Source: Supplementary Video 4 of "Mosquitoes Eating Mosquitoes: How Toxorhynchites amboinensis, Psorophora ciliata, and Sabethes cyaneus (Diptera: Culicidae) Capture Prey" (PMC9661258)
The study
The authors use high-speed filming through magnifying optics to record predatory larvae of three mosquito species with live mosquito larvae as prey, and describe the movements of head and body. Sa. cyaneus is a facultative predator that can also feed on non-living food.

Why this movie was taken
It is one of the Sa. cyaneus strike recordings. The printed label reads "L3 Sabethes on L2 Aedes", a third-instar predator with second-instar Aedes (Ae. albopictus or Ae. aegypti; not stated which). Larvae are free in water, unstained, in one colour view. In the paper's strike figure the Sabethes has the light trunk and the prey the dark trunk; the same probably holds here. The label gives 2142 frames per second and "0.5x" (magnification or playback speed, unclear); the methods give other rates (2,531 and 4,352) and fourth-instar predators. About half the frames are duplicates. Whether the view is from the side or from below is not stated. No clock or scale bar.

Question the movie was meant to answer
How do the body and head parts of the Sabethes larva move, and in what order, when an Aedes larva is close by?

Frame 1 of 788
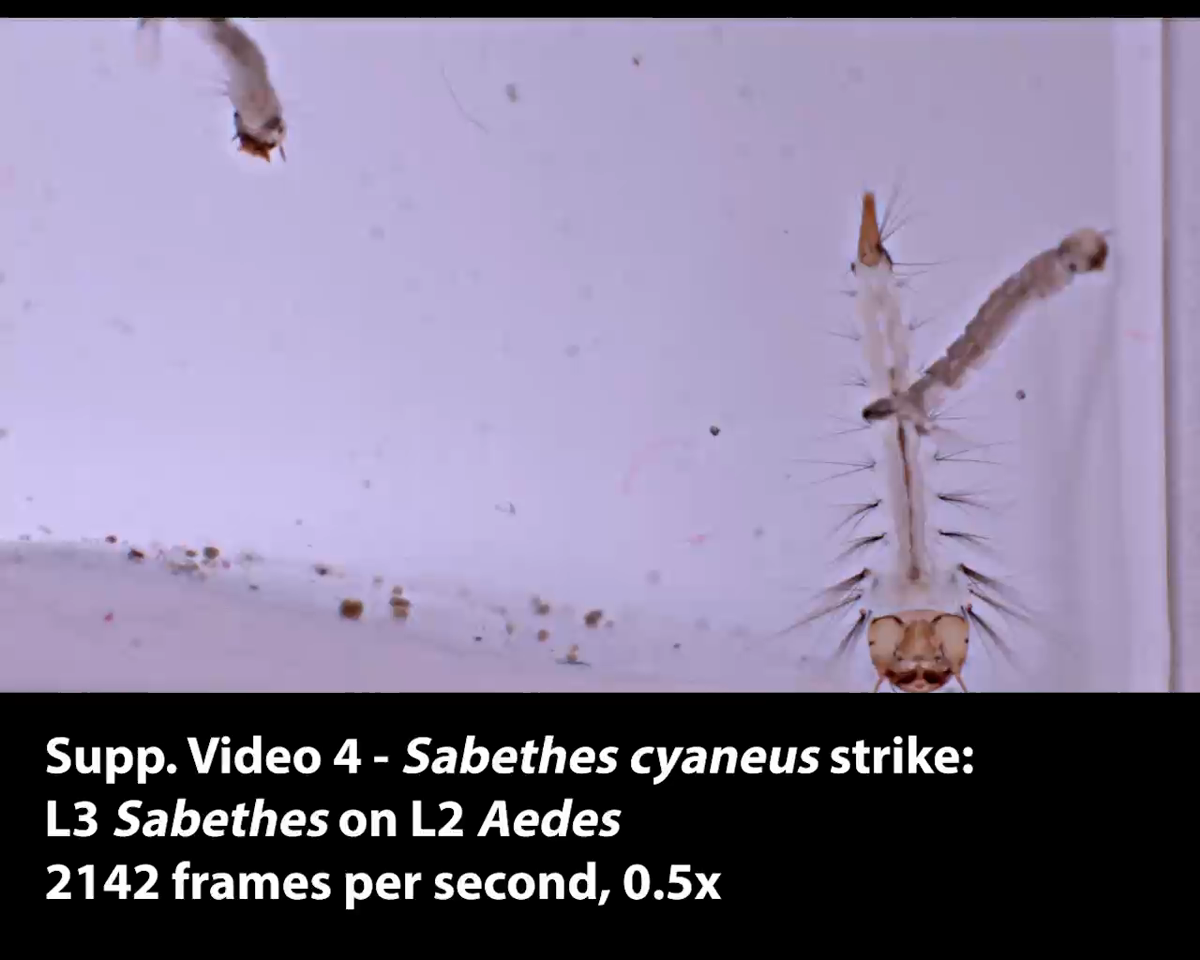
The system is a predator and prey pair of legless mosquito larvae. Each has a hard head capsule on a soft trunk, where segmental muscles work against fluid-filled body cavities, so bending and pressure changes must do the work of limbs. The pale Sabethes also carries stiff lateral setae, which resist drag and probably sense water movement, and a rigid tail siphon that normally serves for breathing air. Paired jaws sit at the front of its head, and the dark midline streak is probably food in its gut, which fits an animal that also eats non-living matter.

The recording asks how this body brings jaws and prey together: by thrusting the head, curling the trunk, using the tail, or some sequence of these.

The Sabethes now appears to be at rest or poised, its trunk nearly straight, the siphon far from the head and the setae spread. The darker Aedes lies obliquely, its tail and siphon overlapping the predator's mid-abdomen and its head pointing away. It is therefore beside the trunk, out of reach of the jaws unless the predator bends. Overlap in this view does not prove touch, and one frame cannot show whether the Sabethes has detected it. Another larva, partly visible, is too distant to be involved.

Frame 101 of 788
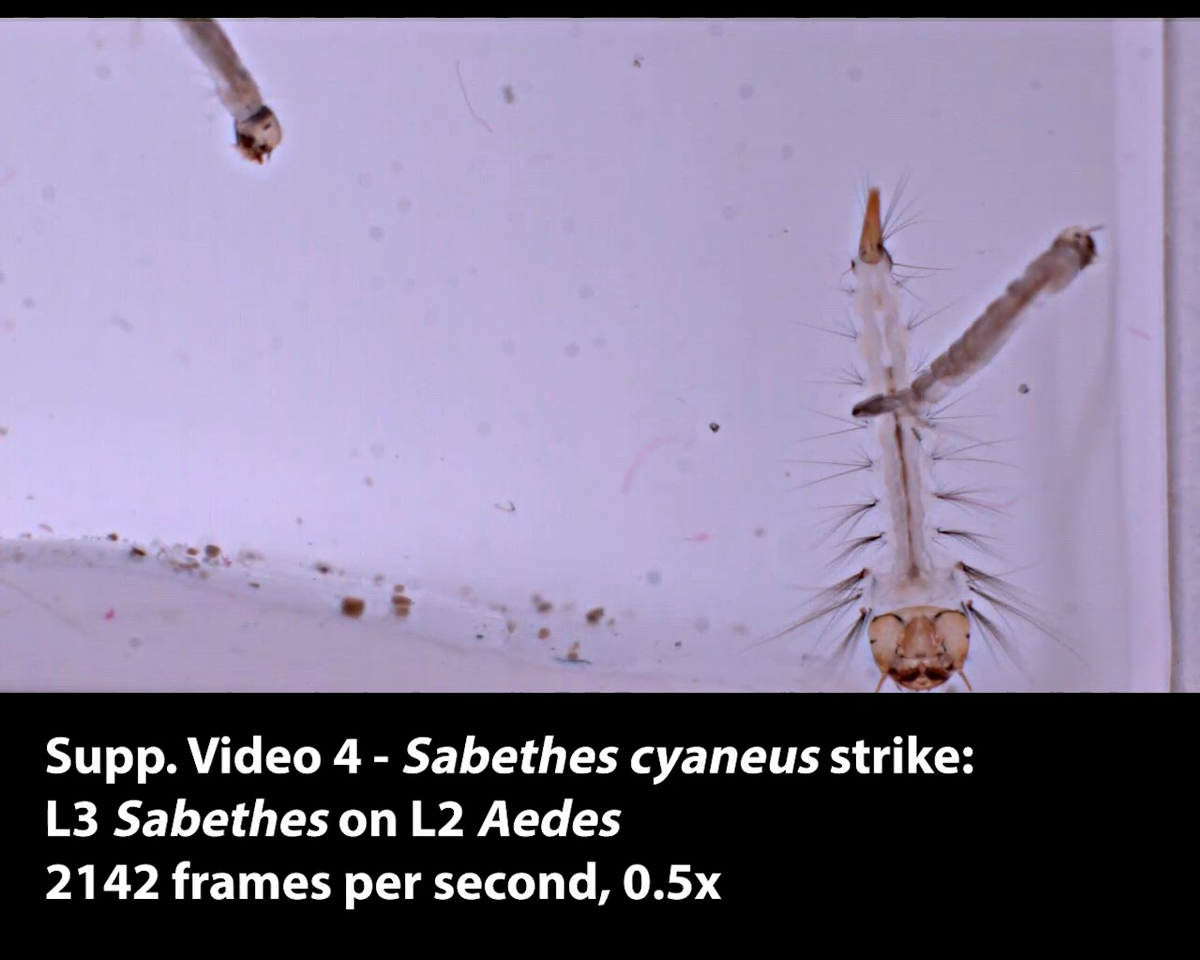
The Sabethes holds still while the Aedes moves beside it. The predator's trunk remains almost straight, its jaws stay at the far end from the prey, and its tail shifts only slightly, so no strike has begun. If the printed rate applies and half the frames are repeats, this stretch lasts only about 20 to 25 milliseconds, too short to tell deliberate waiting from simple rest.

The Aedes straightens its gently curved trunk and appears to roll about its long axis, bringing a different face of its head into view. Unequal shortening of its segmental muscles probably drives this, as part of slow swimming or feeding rather than escape, since it neither whips its body nor leaves. The distant larva makes a similar slow turn, which fits ordinary activity.

The prey's siphon still crosses the predator's abdomen among its setae. Its motion could stir or brush these hairs and supply a mechanical cue, but the Sabethes shows no clear response yet.

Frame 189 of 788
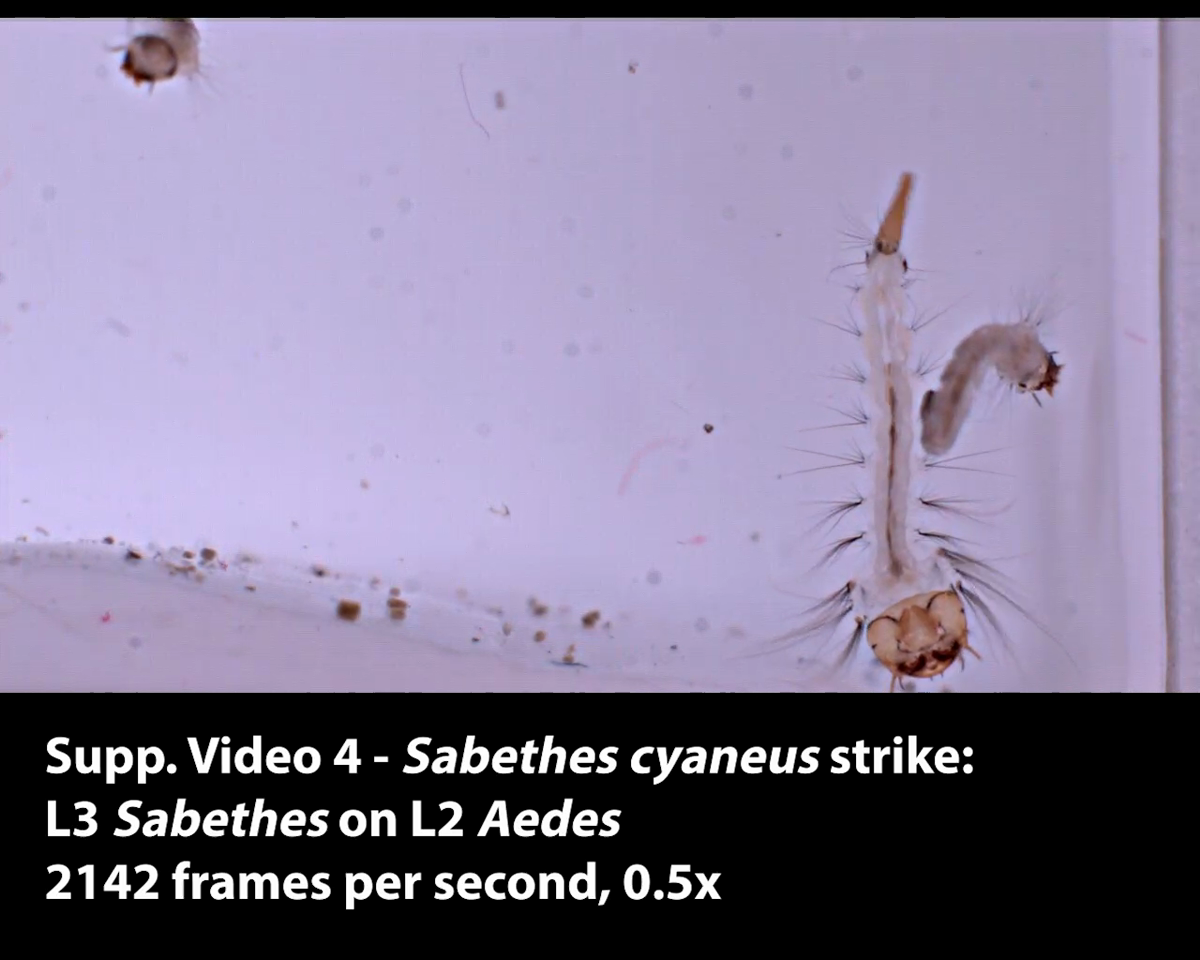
The Sabethes now prepares and starts its strike, and the head acts before the body curls. Over roughly the last 10 milliseconds it turns its head slowly toward the Aedes, by about 15 degrees, while its siphon leans the same way by less than 10. In the same stretch a slender dark hook swings out from under the front of the head on the prey side, until it stands beside the antenna; its partner on the other side already protrudes. These are probably the hooked tips of the maxillae spreading ready to grasp, although slight head roll could help expose them. In another Sabethes strike from this study, hooked mouthparts also open before the trunk bends.

Only in the last frames does the siphon jump toward the prey, faster than the head, as the mid-trunk bows away. Longitudinal muscles on the prey's side are probably shortening against the body fluid to start a C-shaped curl. The spread hooks and aimed head favour a directed strike over a random swimming bend.

The Aedes moves first. It hooks its front end over and draws its siphon off the predator's abdomen, probably in an ordinary swimming stroke. The predator's faster head turn begins as that siphon leaves the setae, so a touch or water-flow cue is plausible but unproved.

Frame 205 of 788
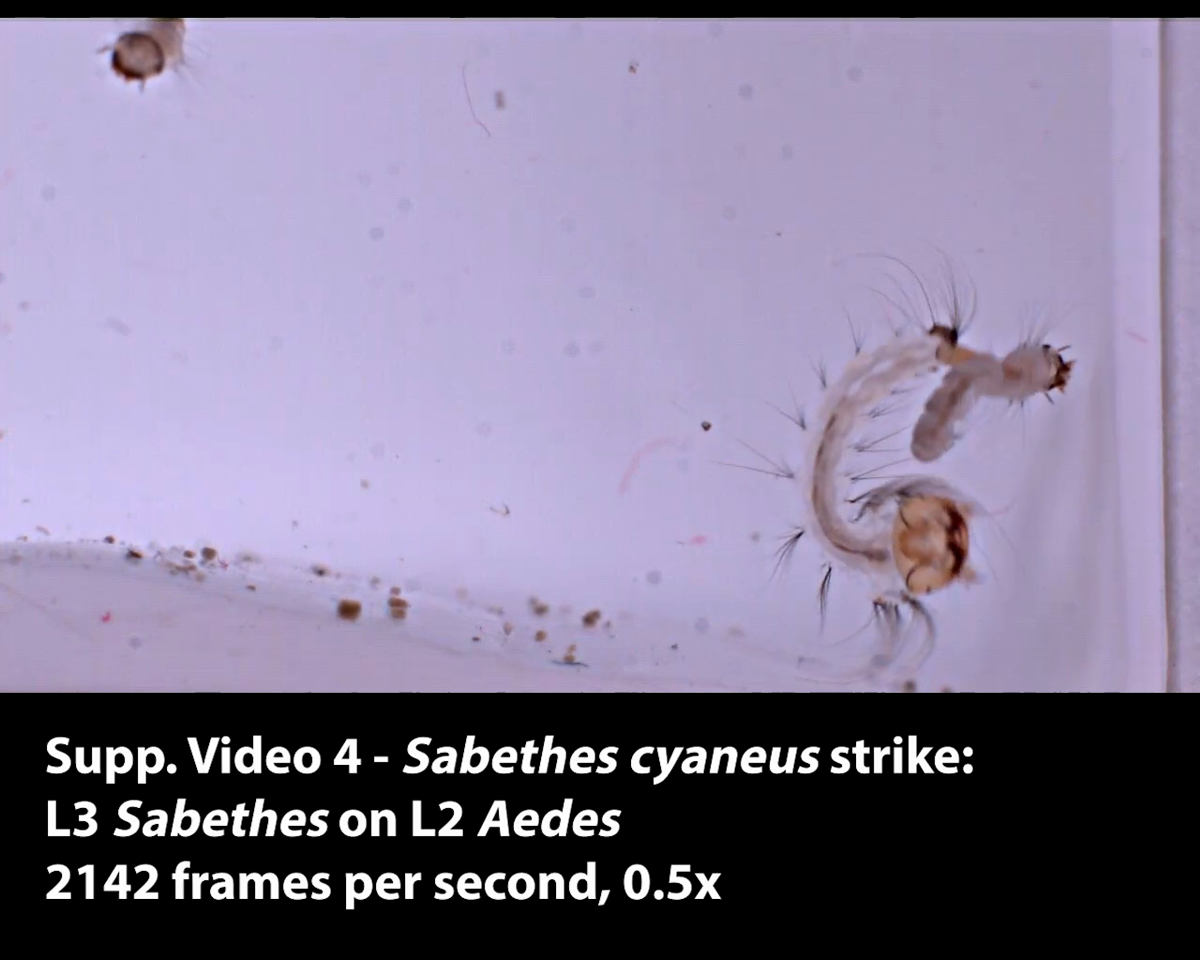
The Sabethes closes a C-shaped curl around the Aedes, bringing its rigid siphon across to the prey's far side, with its head appendages held spread. In this fast phase the tail clearly leads: the siphon swings through more than a right angle and reaches across the prey's front trunk while the head turns less and the jaws still face past the prey. Longitudinal muscles along the inner side are probably shortening strongly, flexing the last segments first and then deepening the trunk bend. The middle bows away as both ends swing in, as expected for a body with nothing to brace against. The tail and thoracic setae stream behind, showing strong drag.

At each front corner of the head a second process now stands out beside the antenna. This fits maxillae kept open throughout the swing, so that the grasping gap is ready before the prey arrives.

The Aedes keeps its hooked posture until the siphon overlaps it, then its arched trunk dents inward at that place. This favours real contact, with the siphon working as a hook to trap prey or sweep it headward, though a prey flinch could contribute. At the printed rate, allowing for repeats, this takes about 4 milliseconds, probably too fast for the prey to escape.

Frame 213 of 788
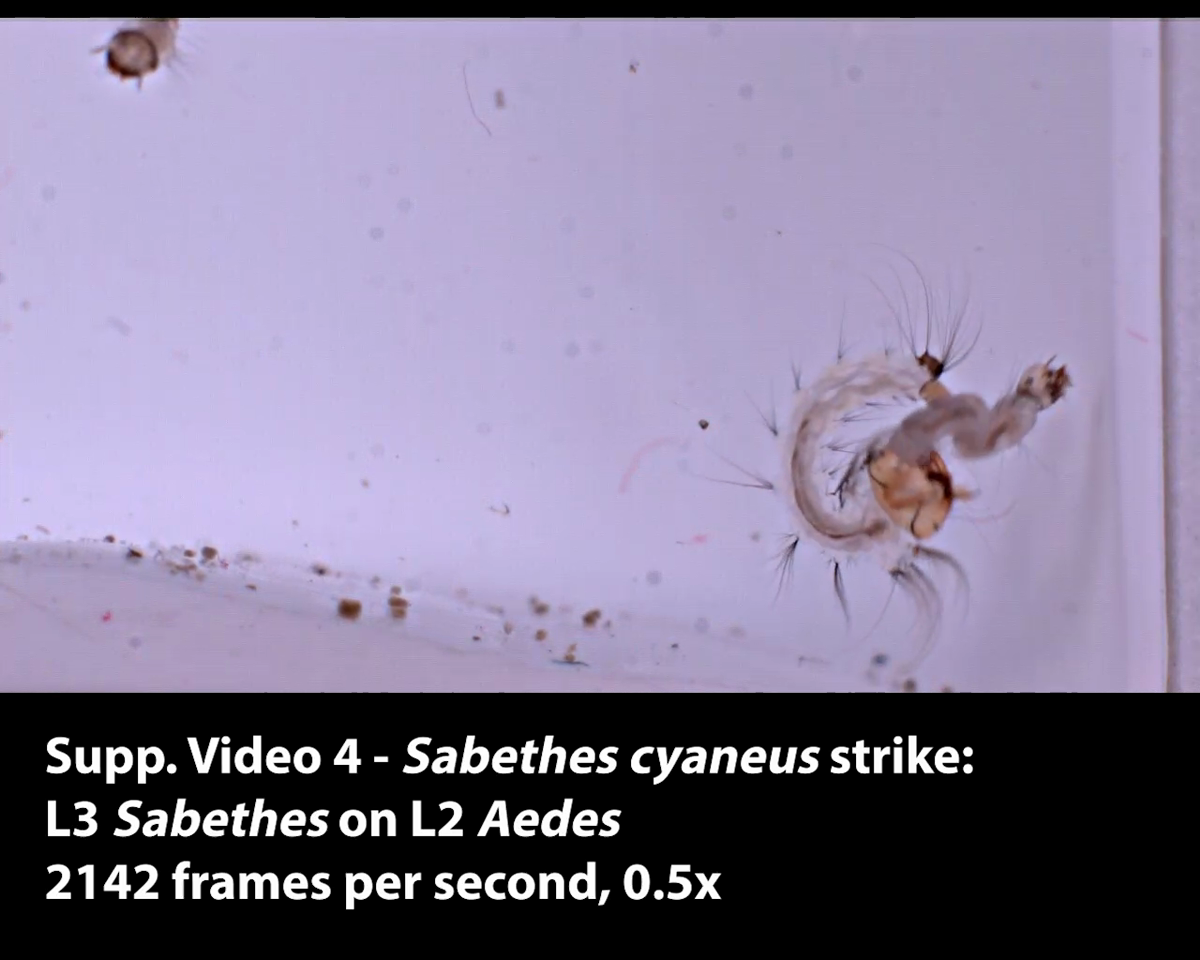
The Sabethes tightens its curl into a near-ring, and the head now does more of the closing than the tail. The head travels about twice as far toward the siphon as the siphon base advances, while the mid-trunk bows further away. The inner-side longitudinal muscles probably now shorten along the front of the trunk as well, so within the fast phase the order looks like tail sweep first, head closure second. Thoracic setae trail behind the head as it moves through the water.

The Aedes is carried into the narrowing gap. Its hind trunk moves with the siphon until it overlaps the edge of the predator's head capsule, while its own head shifts little. This supports a headward sweep by the siphon, but the oncoming head covers most of the distance. The prey's deepening S-bend could include its own muscle contraction.

The predator still holds its head appendages out: on the side away from the siphon a process, probably the maxilla, stands beside the antenna. The mouth still faces past the prey's head and no grasp is visible; overlap does not prove touch. Allowing for repeats, closure takes about 2 milliseconds at the printed rate.

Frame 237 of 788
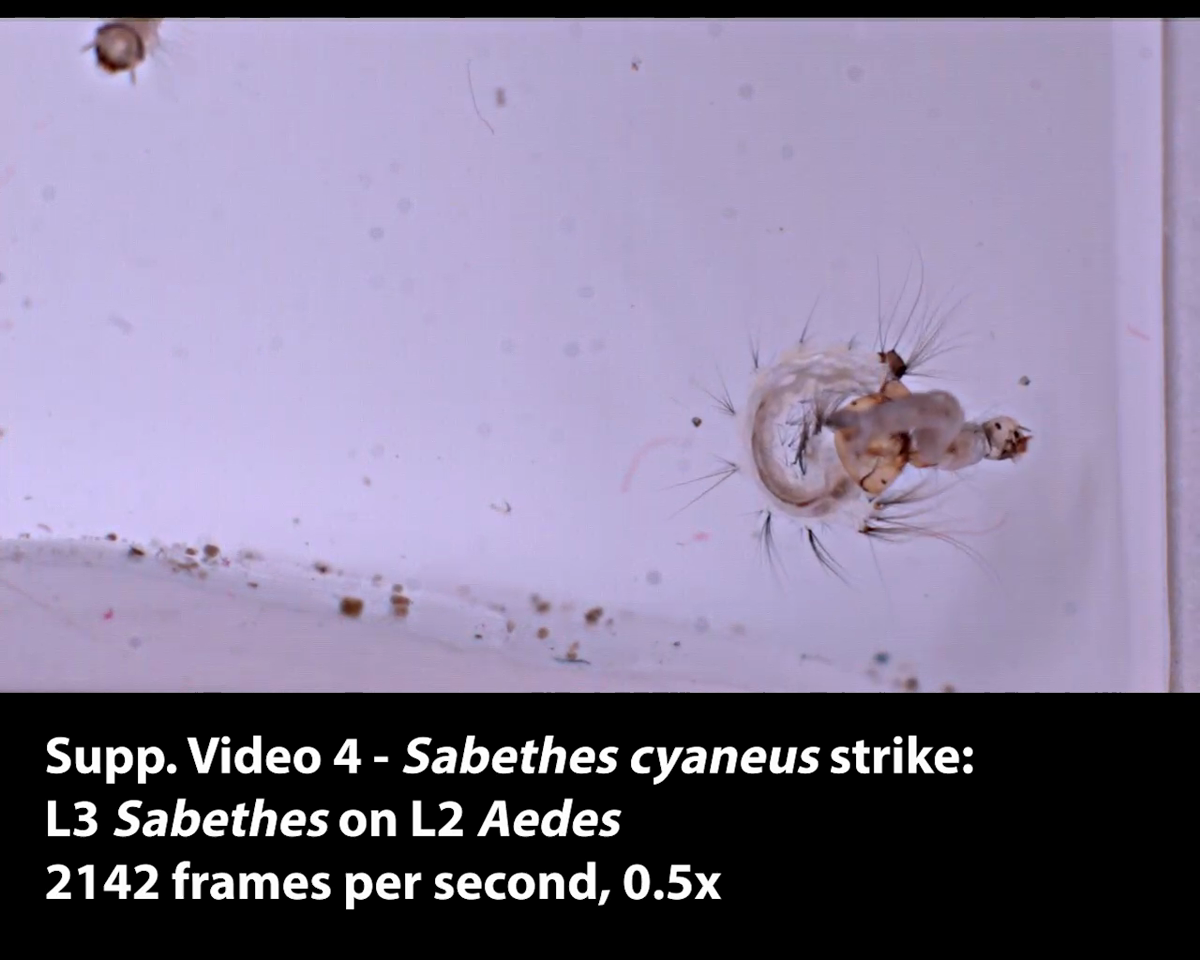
The Sabethes completes the ring and then holds it, shifting from a fast strike to restraint. Its head finishes swinging inward until its front lies against or beside the siphon with the prey between them. Most of this happens in the first third of the interval, roughly 2 milliseconds at the printed rate allowing for repeats. Just as the prey's folded trunk comes across the mouth, the spread process on the side away from the siphon stops showing free in the water. From then on only a brown edge shows along the prey's underside there, probably antenna and maxilla lying against it. This fits the maxillae meeting the prey, but their closing stroke is covered.

The trunk then stays tightly curled, probably through sustained inner-side muscle contraction, while the thoracic setae keep sweeping round after the head, as expected of flexible hairs lagging in water.

The Aedes lies with its hind trunk across the predator's head and its own head outside the ring. It swings and rolls, exposing its eyes, and its trunk bunches into a deeper hump, through compression, its own contraction or both. Predator and prey drift together, which strengthens the case for a physical hold. A bite is plausible but not shown.

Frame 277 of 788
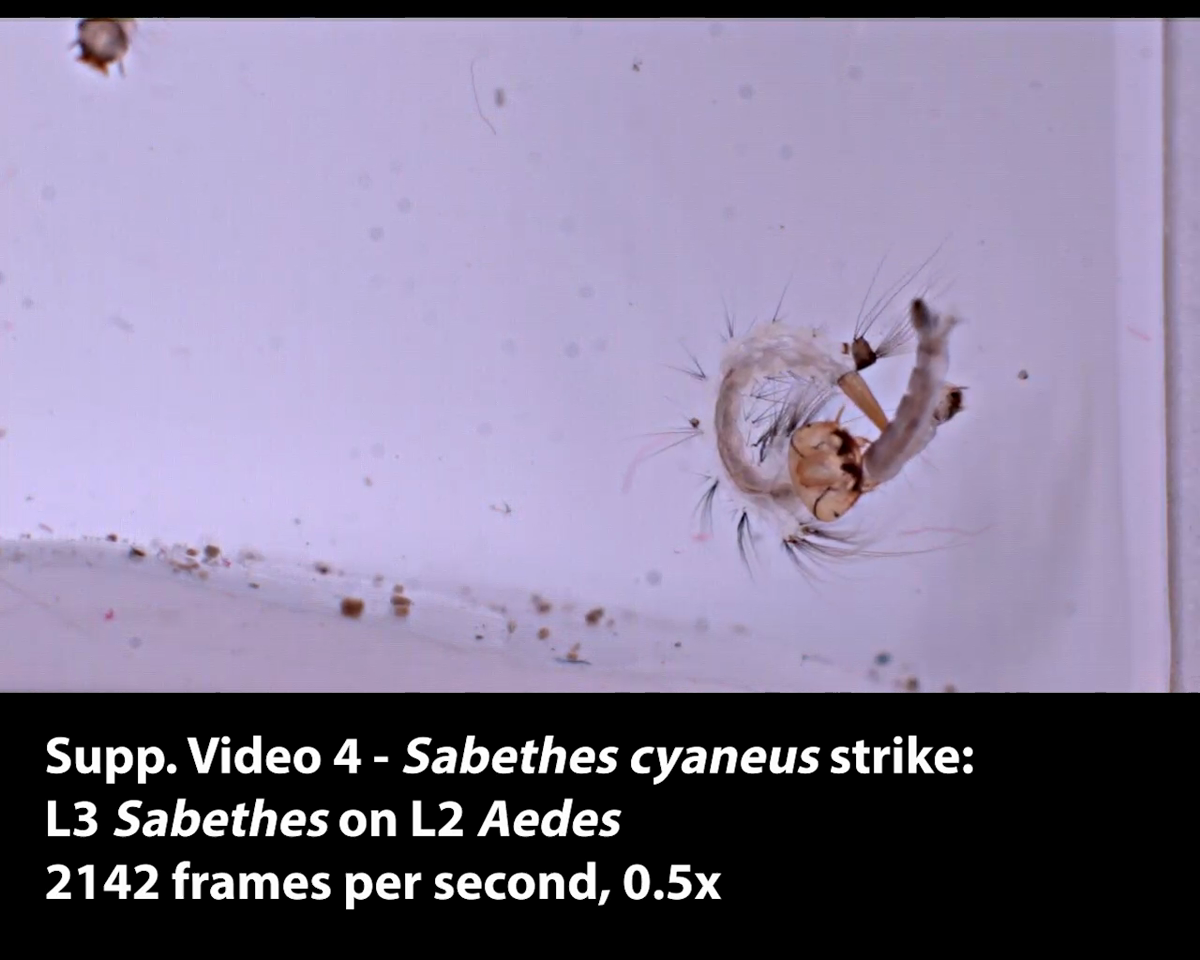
The Sabethes keeps its hold while the Aedes struggles around a fixed point at the predator's mouth, and the grasping mouthparts come into view. As the prey's hind trunk lifts off the predator's head, a tan process with a dark hooked tip, probably a maxilla, appears in front of the head on the siphon side, curving toward the prey's trunk. It is distinct from the antenna on the same side. Another brown process lies along the prey on the opposite side, so the prey seems flanked by opposed maxillae, with the dark mandibles between them. This makes a mouthpart grip likely, although piercing and any wound are not visible and pinning against the siphon could still contribute.

The prey's hind trunk swings outward and largely straightens, ending with its tail well outside the ring. Its middle stays at the mouth, so the body folds into a V. The prey probably powers the swing with its own trunk muscles. The hump seen earlier unrolls toward the tail, so it was probably partly active bending.

The predator's ring loosens slightly as its head shifts away from its tail base, exposing the siphon, which still reaches the prey beside the mouth. Allowing for repeats, this takes about 9 milliseconds, slower than the strike.

